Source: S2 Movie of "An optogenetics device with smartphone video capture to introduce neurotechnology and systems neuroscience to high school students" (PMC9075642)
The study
The authors build a low-cost Arduino device that pairs red-light stimulation with smartphone video through a stereoscope eyepiece, and test it on transgenic adult Drosophila melanogaster before using it in a school workshop.

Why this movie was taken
It is an example recording from device validation. One 2 to 3-day-old fly is glued by the notum to a 0.1 mm tungsten wire, with no surface under its legs. The genotype is not printed; from the text it is most likely SS1540-split-Gal4 driving the red-light-activated channel CsChrimson, raised on retinal food. Single view, ordinary colour video, no fluorescence readout. In the protocol, a 627 nm LED 2 mm from the fly comes on for 300 ms, 1.5 s after the shutter press is detected. Recording used a slow-motion app that simulates 1000 frames per second, so many frames may be interpolated or repeated; true playback timing is unsure. No clock or scale bar.

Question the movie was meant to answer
Does the fly's behaviour change in relation to the red light, and if so how and when?

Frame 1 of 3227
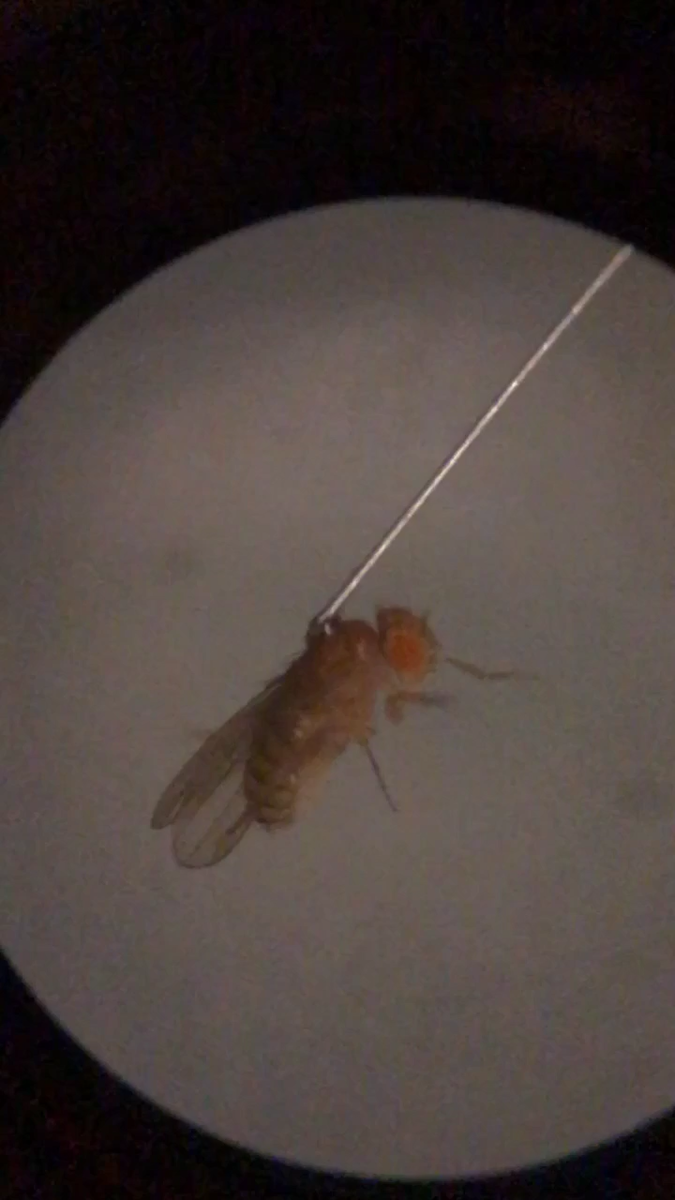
The fly is hanging at rest, not flying: both wings are folded back along the abdomen, with no blur from wingbeats. It is fixed by the notum and has nothing under its feet, so its legs dangle. One foreleg reaches forward past the head, another front leg is bent beneath it, and a further leg hangs down. In tethered flies generally, loss of tarsal contact favours flight, so the folded wings suggest this fly's flight circuits are currently quiet. A single frame cannot rule out slow leg movements.

Normally, brain neurons send commands through descending neurons to motor circuits in the ventral nerve cord, which drive the leg and wing muscles. If the genotype is as presumed, the split-Gal4 neurons carry CsChrimson, a cation channel that uses retinal from the food as its chromophore. Red light should open it within milliseconds, depolarizing those cells and making them fire. The orange eye is probably mini-white pigment, common in transgenic flies.

The experiment asks whether a brief pulse is enough to trigger a motor act. No red flood is visible on the fly or background, so this is the pre-stimulus baseline. The fly's own eyes could also detect a bright pulse, so timing alone would not prove optogenetic drive.

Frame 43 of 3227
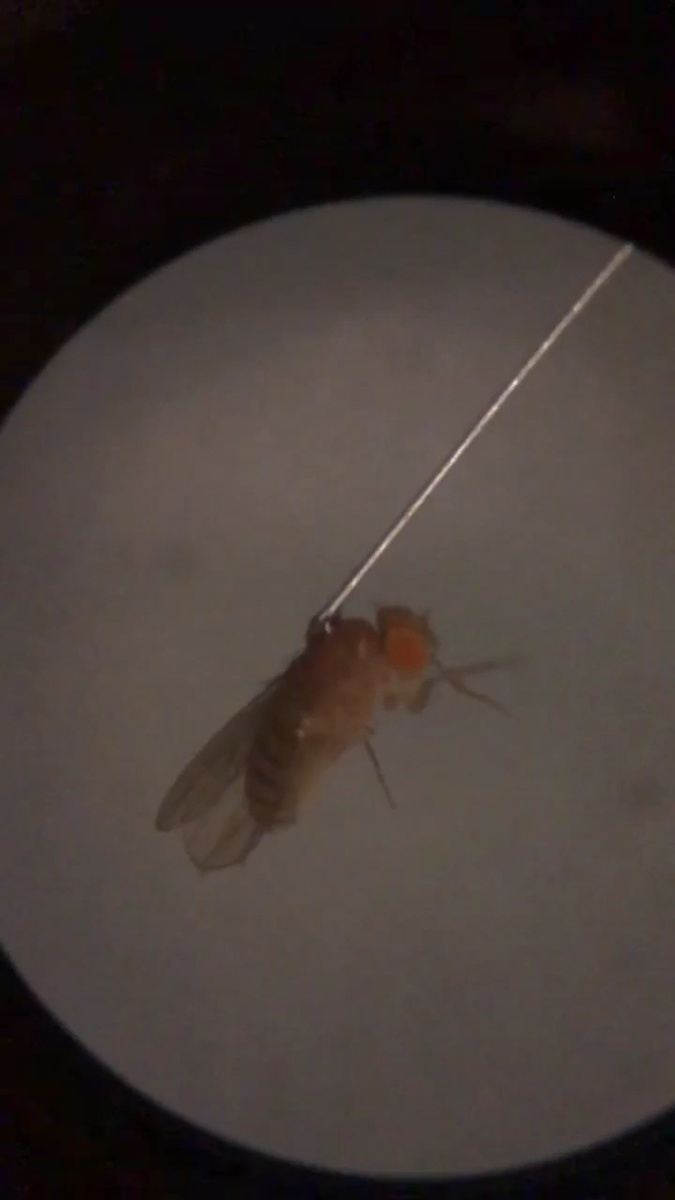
The fly is moving its legs on its own, before any red light is visible, so its leg motor circuits are active while its flight circuits stay quiet. The bent front leg extends forward to meet the outstretched one, and by about halfway through the interval the two cross in front of the head, then hold that posture with only small shifts. Motor neurons of the prothoracic neuromere probably drive it. Bringing the forelegs together resembles the start of foreleg rubbing, but one crossing without repeated strokes could equally be searching by legs that find no surface.

The rear of the body is also active. A faint leg, probably a hind leg, lies over the dorsal edge of the wings at first and then drops from view. By the end a thin tip, probably a tarsus, shows at the ventral wing margin, while the lower wing drifts slightly ventrally without beating. A hind leg reaching around the wings, as in wing grooming, would explain this, though too little of it shows to be sure. The leg below the thorax barely moves.

The earlier "at rest" applies to flight only: this baseline includes spontaneous leg movement, so a leg twitch alone during the pulse would be weak evidence of a light response.

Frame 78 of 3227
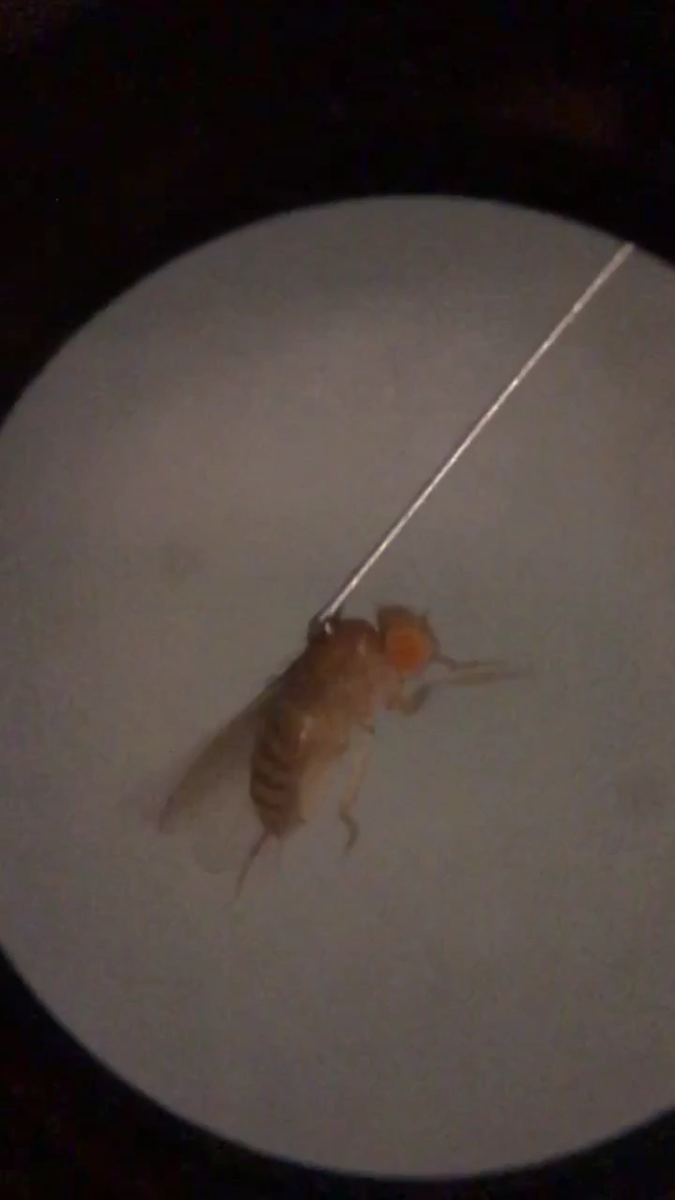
The fly's spontaneous movement now involves most of its legs and then its wings, still with no red light visible. The forelegs draw together until they lie nearly parallel ahead of the head. From about the middle of the interval a long leg swings down beside the abdomen while the straight leg under the thorax is drawn in, and the long leg then bends up again. Their places under the thorax suggest that these are the two middle legs. Over the same frames the tip at the ventral wing margin lengthens past the abdomen tip, so it is probably a hind leg pushing out from beneath the wing. More posterior leg neuromeres have therefore probably joined the prothoracic one.

At the very end both wings blur as they start to lift off the abdomen. A hind leg that was pressing on them, as in wing or abdomen grooming, may have let go, or the wing muscles may be starting to move them. With no wide stroke, this is not yet evidence of flight. Frame interpolation could exaggerate the blur. Either way, wing movement can begin without a visible pulse, so the baseline is less quiet than it looked.

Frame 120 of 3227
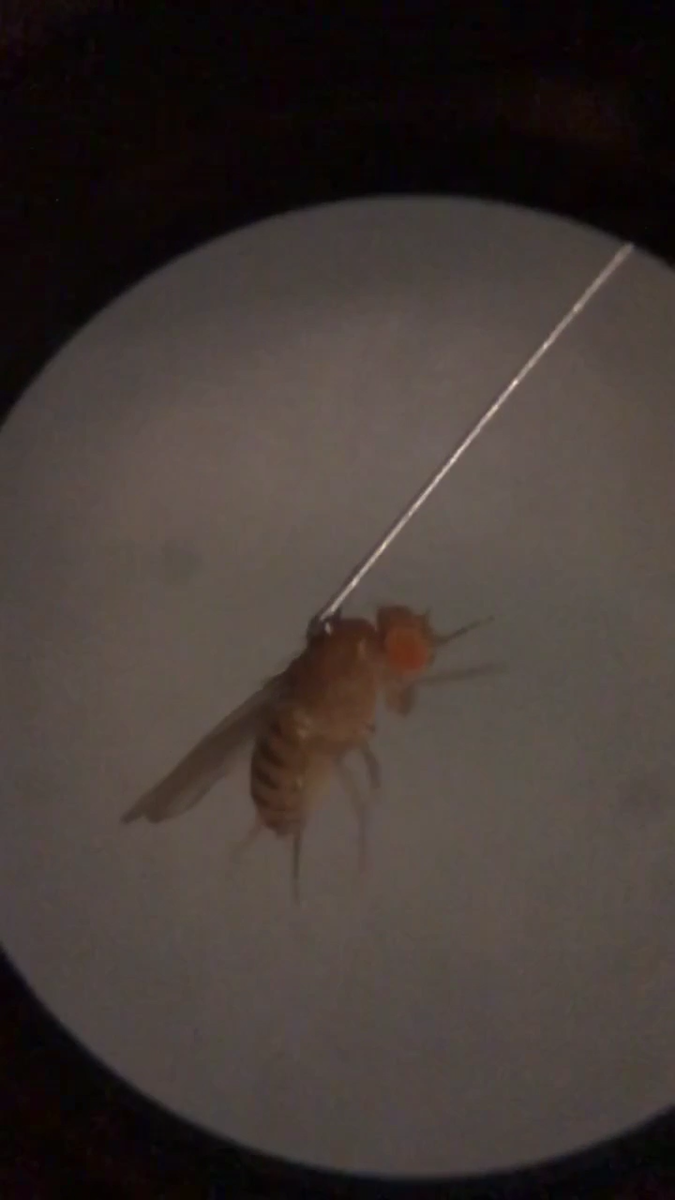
The fly does not go on to fly: its wings complete one fast dorsal swing, over roughly 12 frames, which leaves them nearly edge-on and off the abdomen with its bands exposed, and they stay there without beating. Flight start would bring continuing wide strokes, so this is a single change of wing position. Both hind legs show together at the abdomen tip just as it happens, which fits a hind leg releasing wings it had been pressing down, although hinge muscles could contribute.

Leg motor activity continues without visible red light. One hind leg then straightens below the abdomen and the two separate again, which could be rubbing or kicking. The leg under the thorax extends downward. A thin process rises briefly behind the tether point. It is probably the far-side middle leg reaching over the notum toward the glue, since the straight leg under the thorax is missing while it is up and a bent leg is back there by the end. The forelegs also part: one angles up before the face while the other stays forward.

Several leg neuromeres are probably active, as in grooming or struggling against the tether. Wings can thus swing off the abdomen spontaneously, so only a sustained wingbeat would be a clear sign of flight in response to light.

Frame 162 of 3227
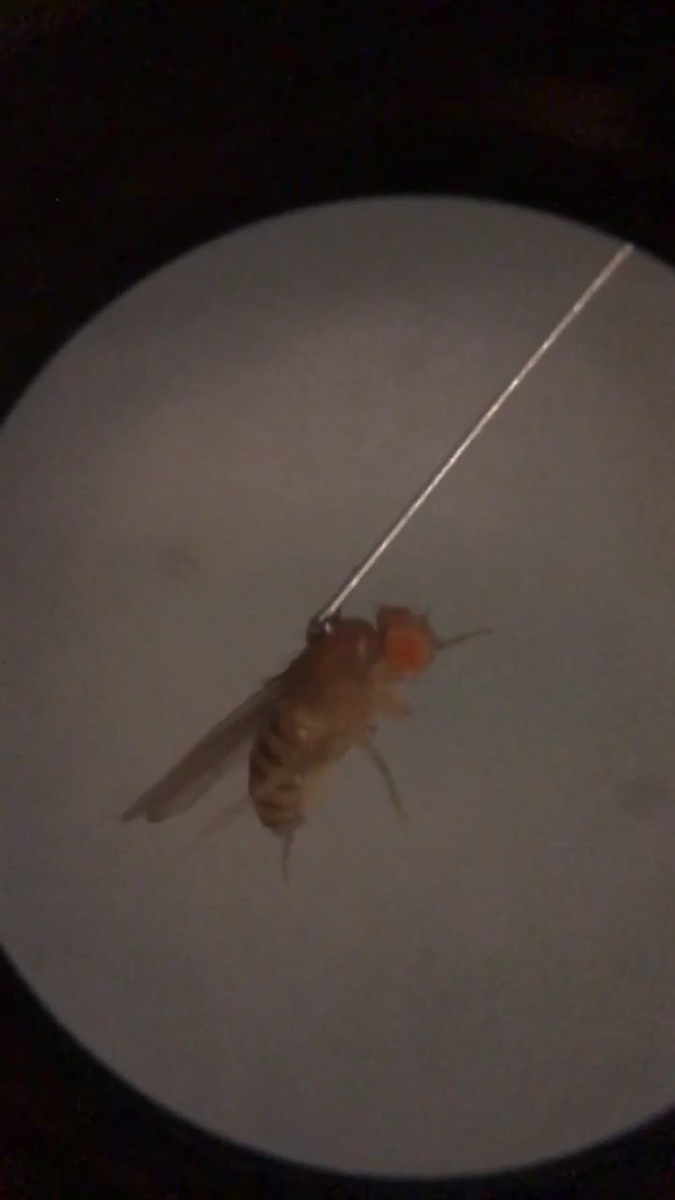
The fly keeps moving its legs without flying, and no red light is visible, so this is still baseline. The forelegs now do different things: one stays extended in front of the face, while the other blurs upward toward it, then withdraws and ends folded beneath the head. Left and right prothoracic motor circuits can therefore act separately here, unlike in the earlier crossing.

Under the thorax, two legs also move in opposite ways: the long hanging leg is pulled up early, while the bent leg beside it, probably the other middle leg, straightens down and forward and holds for the rest of the interval. One hind leg stays by the abdomen tip, while a pale segment comes to lie across the abdominal bands and a faint leg shows below the wing. That could be the other hind leg drawn up to groom the abdomen, but no repeated strokes are visible to confirm it.

The wings remain off the abdomen without beating, so leg motor activity continues without sustained flight drive.

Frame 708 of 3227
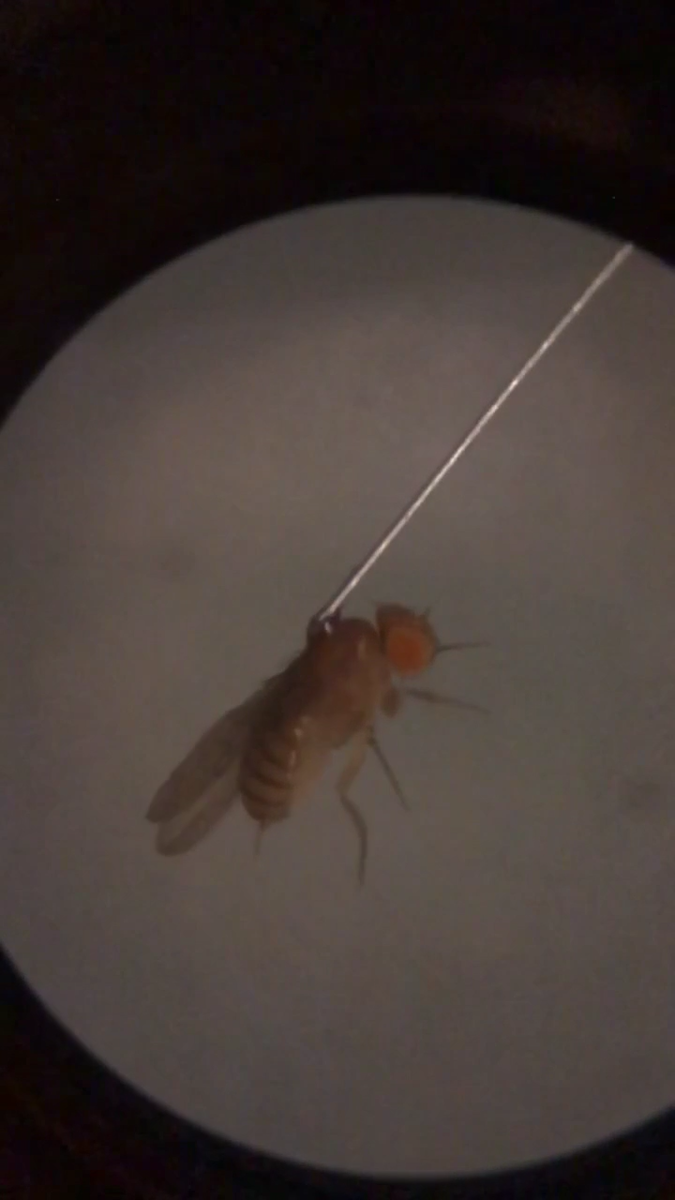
The fly goes on moving its legs without flying, and near the end its wings drop abruptly from their raised position. A hind leg first sweeps out below the wings and a long leg unfolds under the thorax. The legs then shift more slowly for a long stretch, although posture never stops changing. Later the two legs under the thorax lie nearly parallel. One sweeps back and folds against the abdomen, then straightens downward and holds there, bent near its end. Its partner stays extended and the visible foreleg barely moves. The backward sweep could be searching for a surface or abdominal grooming; one cycle cannot distinguish them.

Just before the wings move, a blurred leg, probably a far-side hind leg, passes back over their dorsal edge. Over the next 20 frames or so the wings swing ventrally and show more of their flat surfaces, in one movement rather than a wingbeat. That order favours a leg pushing the wings down, as in wing grooming, over rotation by the small direct muscles at the hinge, which remain possible.

No red light is visible anywhere in this interval up to the wing drop, so it cannot be credited to CsChrimson, nor called flight.

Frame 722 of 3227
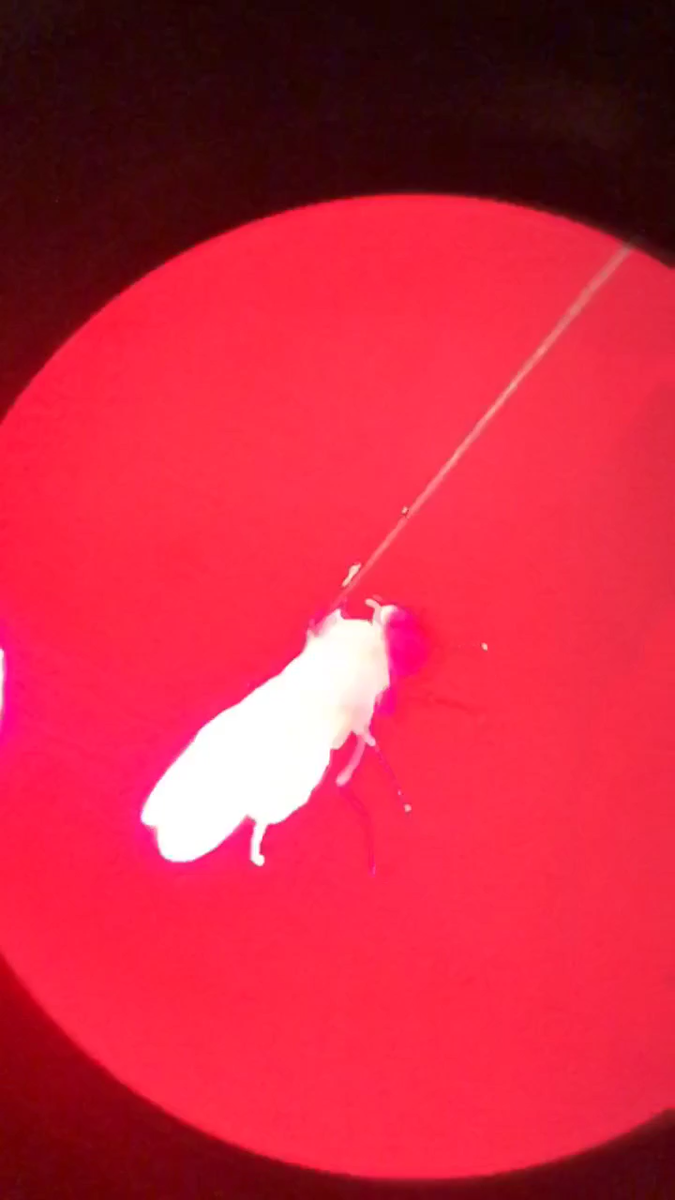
The red pulse has now reached the fly, but it has not yet produced a clear motor response. Red light floods the field and saturates the thorax, abdomen and wings, yet the wings stay folded over the abdomen in almost the same place, with no wide stroke. The legs under the thorax and the leg by the abdomen tip keep roughly their earlier positions, and the abdomen leg probably only looks more prominent because it is brightly lit. Saturation could hide small wing or leg movements.

If CsChrimson is present, its channels should now be opening and depolarizing the expressing neurons. Those neurons must still fire and recruit motor circuits in the ventral nerve cord before muscles move, so an unchanged posture this early does not mean stimulation failed. Blended frames at onset make any latency uncertain. The previous wing shift appeared before visible red light, so it still belongs to baseline.

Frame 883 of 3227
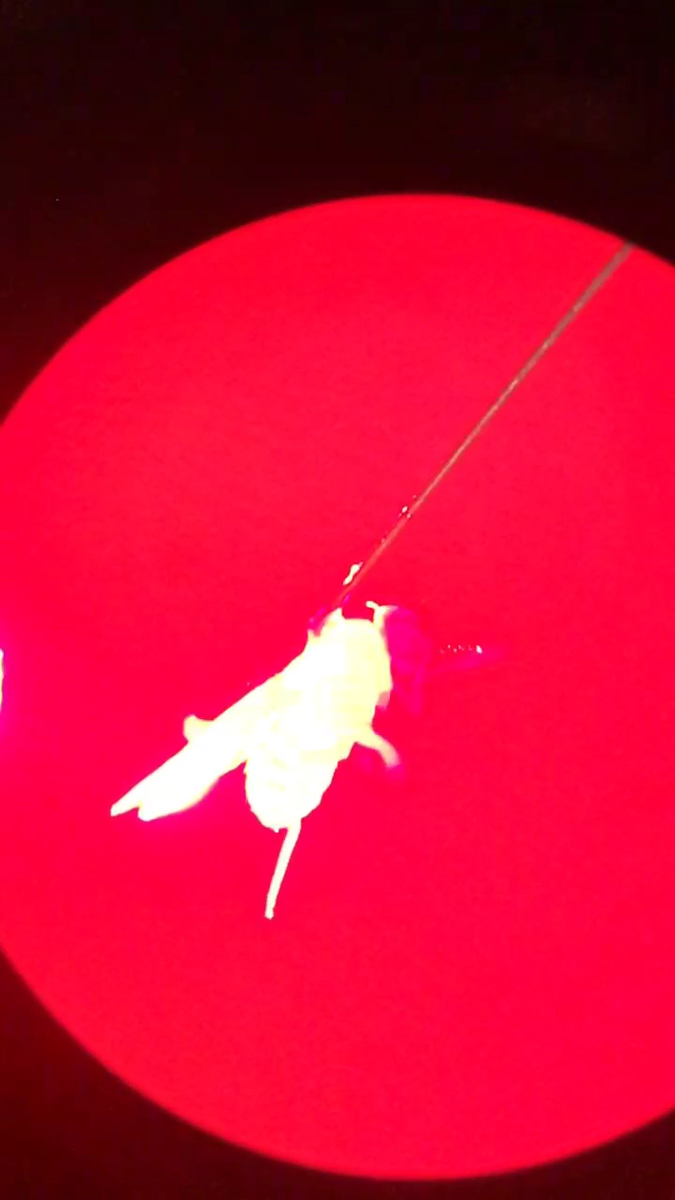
During the red light, the fly switches from a nearly held posture to vigorous movement of its legs and wings, but it does not fly. For the first 60 frames or so of light the wings only sink a little further and one leg under the thorax flexes slowly. That leg then straightens and the folded wings swing dorsally off the abdomen, about 70 and 80 to 90 frames after light onset. A blurred leg, probably a hind leg, shows in the gap as they part, so the wings were probably released. They swung off in the same way before the light.

Other legs follow: one rises behind the tether, one extends and bends repeatedly under the thorax, a foreleg sweeps up before the face, and a leg straightens below the abdomen. Another leg rises, dips and rises again over the dorsal edge of the wings, as in wing grooming or kicking.

Motor circuits of several leg neuromeres are probably recruited together. If the line is SS01540, it targets the descending neuron DNp09 (PMC6019073), whose activation makes free flies run and then freeze (PMC6135764), so cycling legs in air would fit. Visual startle or resumed grooming would fit too. Frame interpolation makes the latency approximate.

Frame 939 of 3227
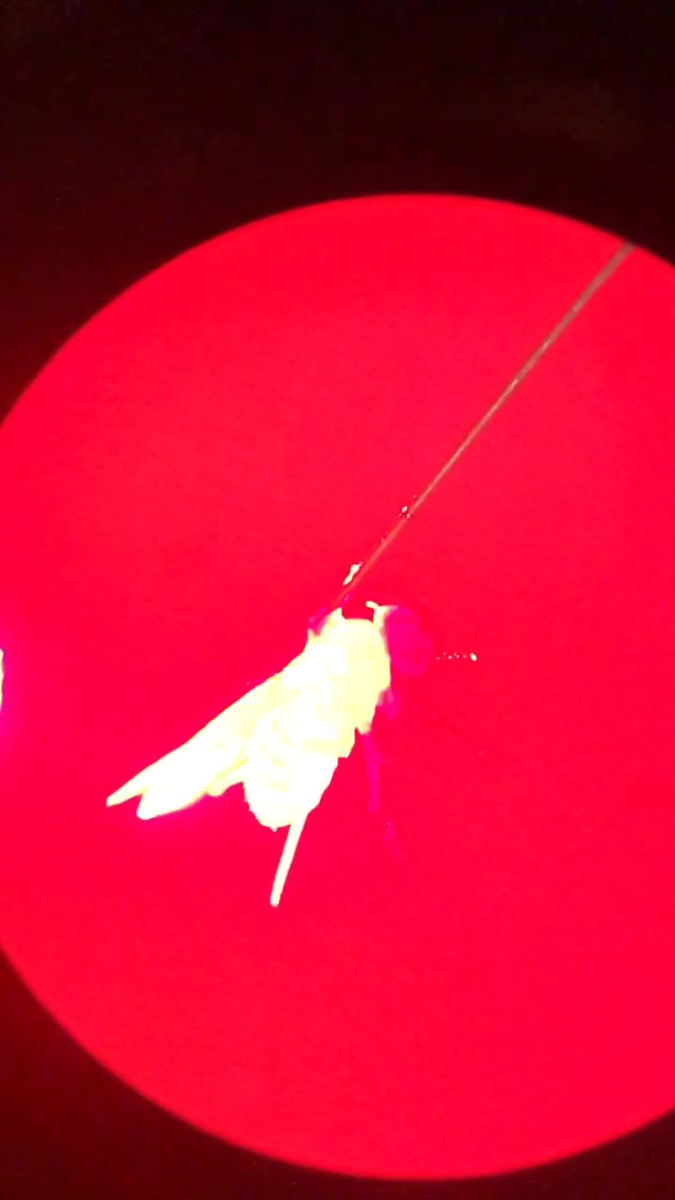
The fly's burst of leg movement subsides while the red light is still on, and flight still has not started. Early on, the leg over the dorsal edge of the wings rises once more, then drops back and disappears by mid-interval. Repeated rises suggest a far-side hind or middle leg making cyclic strokes, as in wing grooming or kicking, rather than a single twitch. Meanwhile the bent leg under the thorax swings down, and a long, dimly lit leg, perhaps the same one, then hangs there with only a slight rise of its tip. The leg below the abdomen stays extended throughout.

The wings remain off the abdomen without beating, even after the dorsal leg withdraws, so that leg is not what holds them there. A small leg-like segment at their ventral edge may be propping them, or wing-hinge muscles or passive hinge mechanics may be keeping them displaced.

Movement that gives way to a hold under continued light resembles the run-then-freeze sequence reported for DNp09 activation in free flies (PMC6135764), if that is the line used here. A startle that fades, or a grooming bout that ends, would look similar.

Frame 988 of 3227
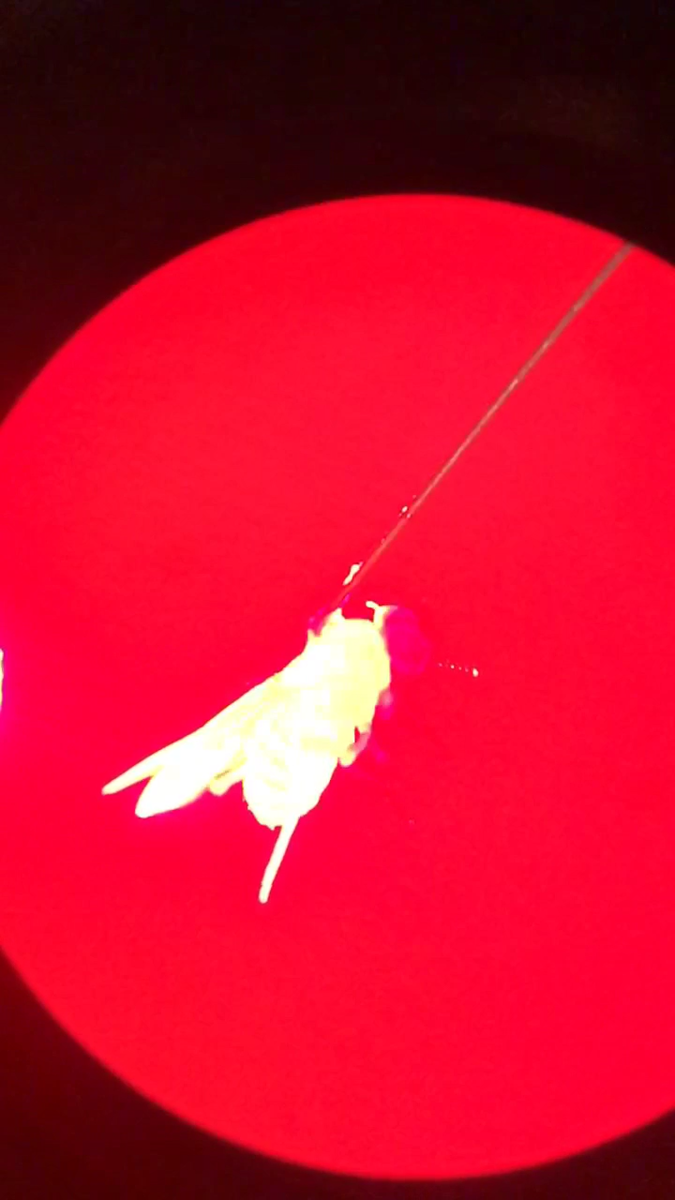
With the red light still on, the fly moves slowly: a leg under the thorax bends and its wings part slightly, but it does not start flying. The hanging leg, probably a middle leg, is drawn up step by step. Its brightly lit upper part shortens against the body, but a faint tip remains visible well away from the thorax and rises only a little, so the leg is bending rather than folding away. The hind leg below the abdomen stays straight and swings only slightly backward.

The wing tips separate gradually as the more dorsal wing lifts a little, without wingbeat blur. Wing-hinge muscles may be opening it, or the small leg-like segment at the ventral wing edge may be shifting the wings.

In flying flies, legs are drawn up and wings opened, but one partly bent leg beside an extended hind leg is not a flight posture. Slow postural adjustment after the burst fits better. CsChrimson drive of that adjustment remains possible but unproven.

